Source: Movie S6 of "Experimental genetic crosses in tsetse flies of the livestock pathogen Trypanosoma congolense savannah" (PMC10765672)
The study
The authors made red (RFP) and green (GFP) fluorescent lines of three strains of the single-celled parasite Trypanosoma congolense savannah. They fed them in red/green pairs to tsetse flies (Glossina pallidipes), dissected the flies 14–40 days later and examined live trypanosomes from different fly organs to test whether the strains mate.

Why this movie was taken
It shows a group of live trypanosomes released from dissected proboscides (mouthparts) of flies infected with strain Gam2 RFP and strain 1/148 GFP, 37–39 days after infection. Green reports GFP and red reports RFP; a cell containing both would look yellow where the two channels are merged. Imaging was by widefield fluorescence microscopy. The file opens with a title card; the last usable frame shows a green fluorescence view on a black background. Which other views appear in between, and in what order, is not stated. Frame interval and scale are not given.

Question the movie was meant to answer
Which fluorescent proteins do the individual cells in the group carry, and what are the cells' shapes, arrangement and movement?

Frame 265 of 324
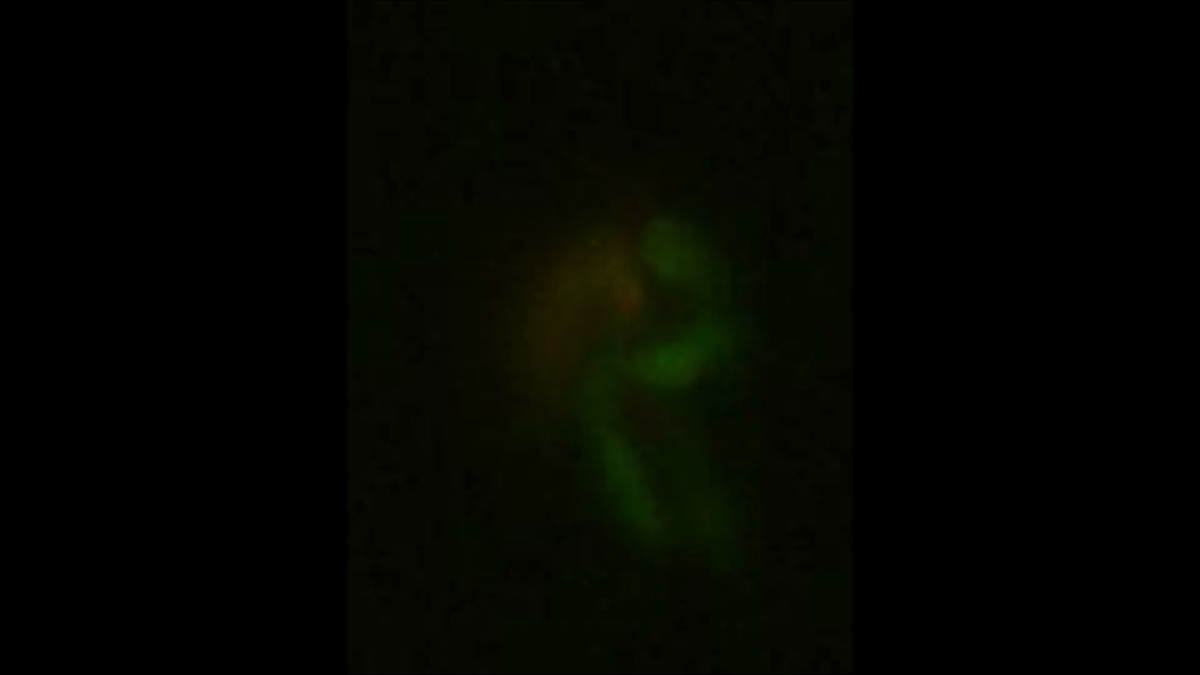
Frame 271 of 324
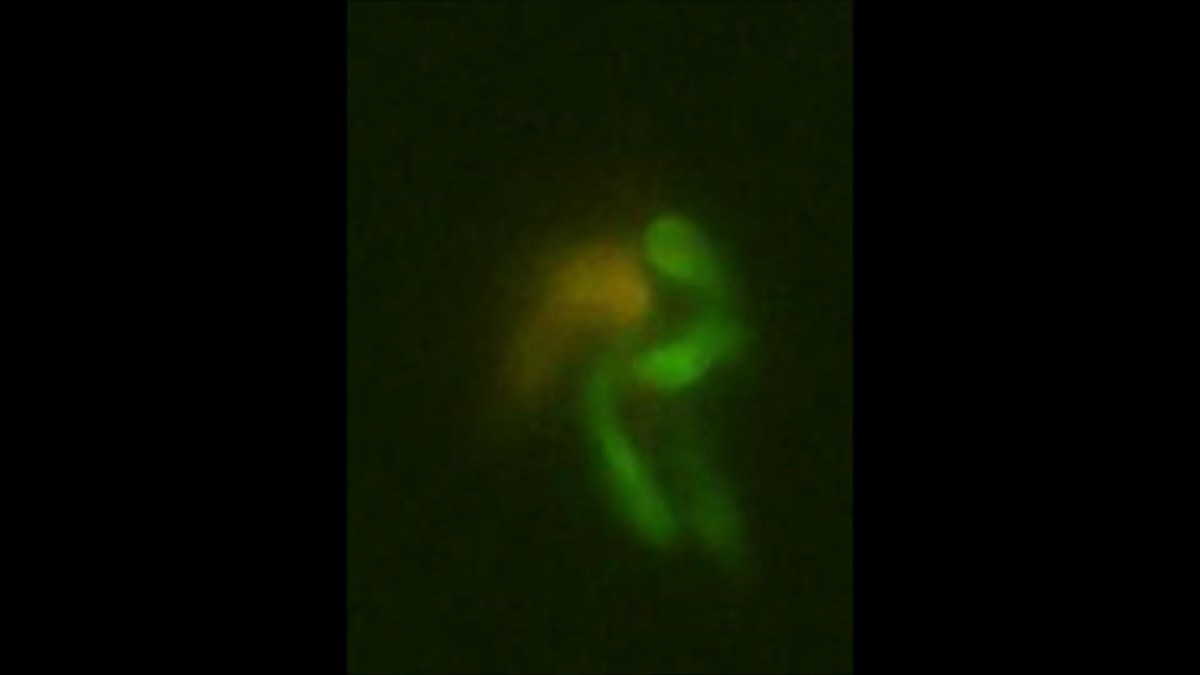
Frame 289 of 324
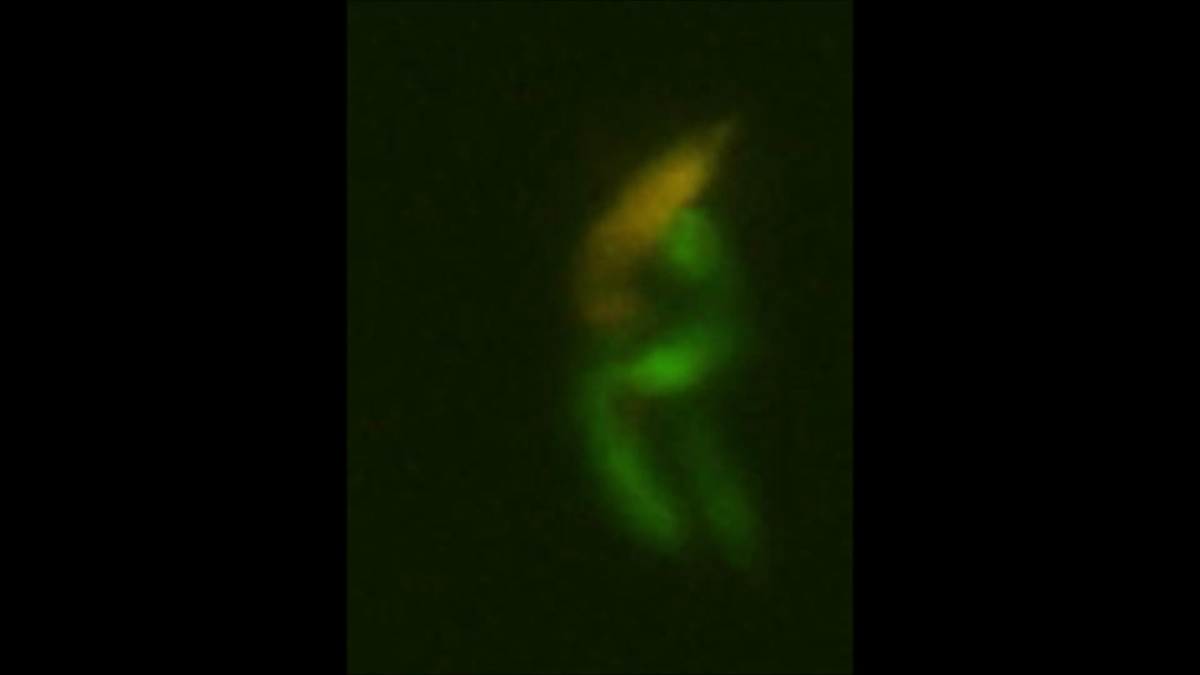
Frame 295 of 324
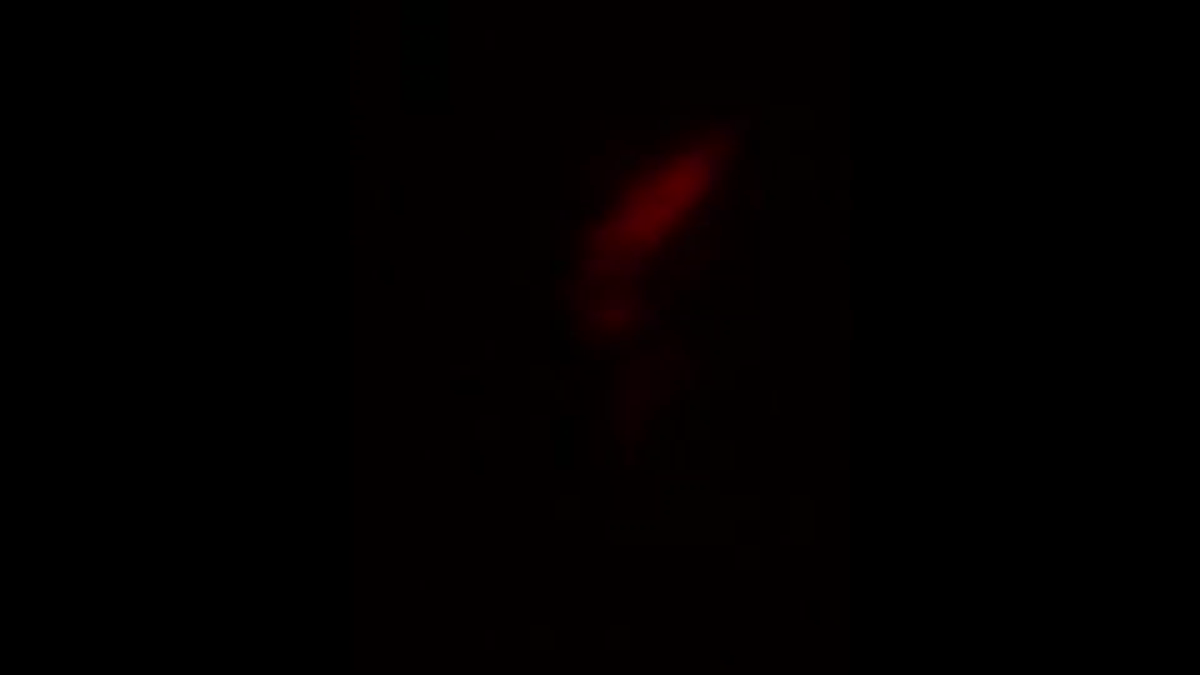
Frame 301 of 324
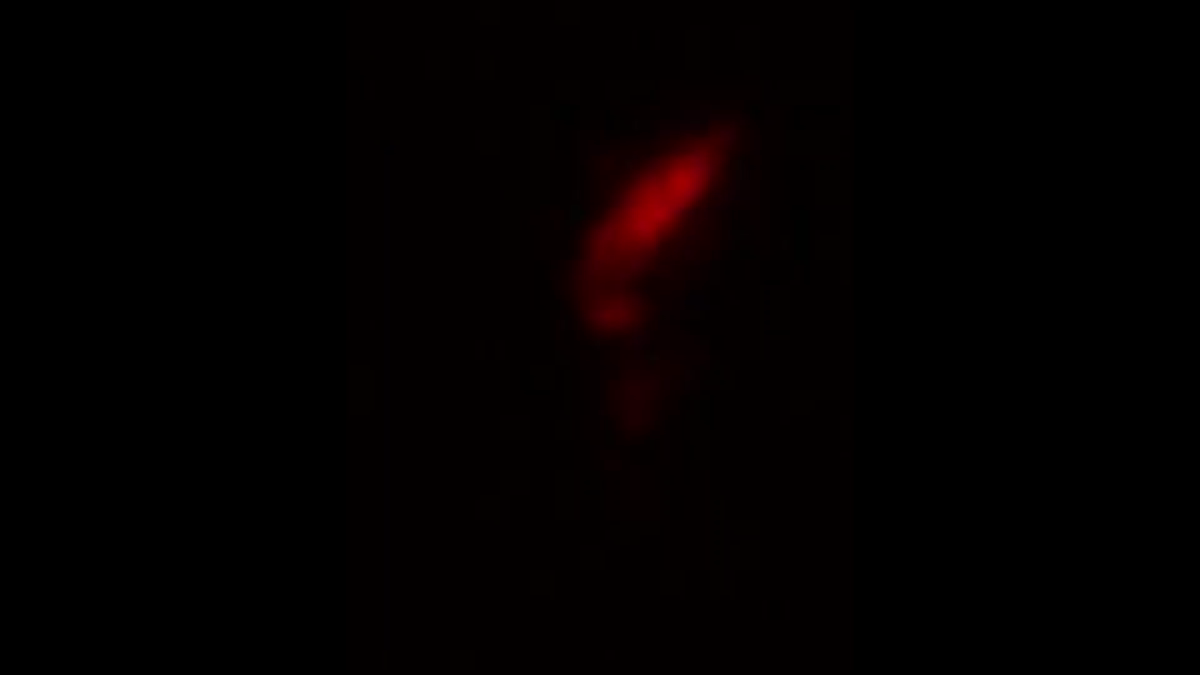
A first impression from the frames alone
A small central cell may be RFP-positive with little or no GFP, a type the title does not mention. Seen: a faint RFP wedge lies where the small central cell lay in phase (258-259). A trace of RFP is already present in the two-channel views (265-289). It persists in RFP alone (295, 301, 310), where it brightens with exposure, and it falls at a dip in GFP (319). Inference: the group may hold GFP-only, double-labelled and RFP-only or RFP-dominant cells, whereas the title lists only green and yellow ones. That would place a Gam2-type cell or an RFP-only segregant inside the same cluster. The weak signal could be defocus or scattered light from the bright cell, though other equally close places do not show it.

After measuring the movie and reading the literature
Faint red patch inside a green-yellow parasite cluster
One small spot at the centre of one parasite cluster gives a weak red signal beyond its bright neighbour's glow, but whether it is a red-only cell, a dim yellow cell, part of the neighbour, or natural autofluorescence cannot be told.

Trypanosomes of a red strain (Gam2 RFP) and a green strain (1/148 GFP) were put through the same flies. This movie shows one clump from the mouthparts, titled as green and yellow cells. The first reader saw a faint red wedge at a small central cell and suggested a third type: red with little or no green.

What could not be tested comes first. There is no unlabelled control cell, no simultaneous focus series and no genotype, and the one fit of green at the spot was too poor to decide; it leaned towards green being present. The count is one patch in one clump.

A red patch is there. It is a local maximum in 3 of 3 red exposures, 15-17% as bright as the yellow cell. At the same distance from that cell other places reach at most 10 units, while the patch reaches 30. Leak from green cells is about 2% in this view. Between two-channel exposures the yellow cell swings about 100 pixels, and the centroid of red excess stays near the patch in 5 of 5.

Some measurements weaken this. The patch is joined to the bright cell by a saddle of red; in the two early two-channel exposures it rises only 2-5 units above it, and with the lowest bleed correction its peak slides to the edge of the transverse green cell in three of five. An anterior part of the yellow cell, anchored in the clump, therefore remains possible. Matching to the teardrop cell is by eye between views taken in turn.

Missing green is not established. The valley in green is real but filled by neighbours' blur: up to 1.5-2.4 units of green per red are allowed, where the accepted yellow cell has 0.69. A weak yellow cell fits as well as a red one. So does autofluorescence: Fig. 7B shows dim granular red in cells classed as green, and cells lacking fluorescence are common.

The source paper already prints this clump as Fig. 5B, with the same dim patch in the red panel, unmarked. Its legend speaks of red, green and yellow groups, and other panels show unmistakable red cells beside yellow ones. In T. brucei, mixed clusters and clones of all colours are in print.

I conclude: a weak local red source, about 92% likely to be more than glow or leak; about 62% likely to be RFP in a separate cell; its colour class undecided. What is left is a small caveat to the labelling of one clump, not a new biological finding.

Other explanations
Probabilities sum to 100% with the two RFP readings.
1. Dim double-labelled cell, 33%. For: GFP bound 1.5-2.4 and fitted value 1.2 both allow it. Against: no GFP peak at the spot. The title would then hold.
2. RFP-only or RFP-dominant cell, 29%. For: partial GFP dip; red cells seen beside yellow ones in Fig. 5C-G and 6B. Against: weak signal, about 15 in two-channel view against about 210 in the red cell of S4, exposure settings unknown; fitted GFP is positive.
3. Autofluorescence of a cell or of debris, 20%. For: dim granular red is seen in Fig. 7B, in cells the legend classes as green (read by eye); cells without fluorescence are common, 19/117 proboscides having only such cells. Against: smooth patch here; no unlabelled control exists.
4. Anterior part of the bright yellow cell reaching under the clump, 10%. For: red saddle, and cells are joined at anterior tips. Against: patch stays when that cell swings (an anchored tip would too), and matches the teardrop's outline.
5. Glow or scatter, 5%. Against: 3 times the largest value elsewhere at that distance. For: in exposure 274 much of the local red is continuous with the bright cell.
6. GFP bleed, 3%. Against: 2% in red view. For: two-channel estimates depend on slope.

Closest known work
Nearest: PMC10765672 (source, opened): the same clump as Fig. 5B, and red, green and yellow cells together in other clumps of this cross. Left as new: only that Fig. 5B and Movie S6 contain an uncommented dim red patch.
PMC3928991 (opened, passages): red and green T. brucei cluster and yellow cells follow cytoplasmic exchange. Same kind of cluster; other species, mixed ex vivo.
PMC2276490 (opened, passages): red, green, yellow and/or non-fluorescent clones recovered from four T. brucei mixed infections. An RFP-only cell would be ordinary; genotyped there, not here.
PMC4870996 and PMC11796343 (abstract openings only): protein transfer by flagellar fusion in T. brucei; a lead, untested here.

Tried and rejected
Glow (distance control; movement): disfavoured, though separation is shallow in the early exposures. GFP bleed: disfavoured; the fitted two-channel slope varied from 0.17 to 0.33 with the region used, so I reran it at three slopes. My first version called the patch simply fixed within a few pixels; that is narrowed here. GFP valley fit: native 1.15-1.25, 1.56-1.69 after adding GFP, 0.69-0.77 after removing it; right direction but large residuals, so undecided. Absolute RFP comparison with other movies: exposure unknown, rough guide only. First script failed on an import.

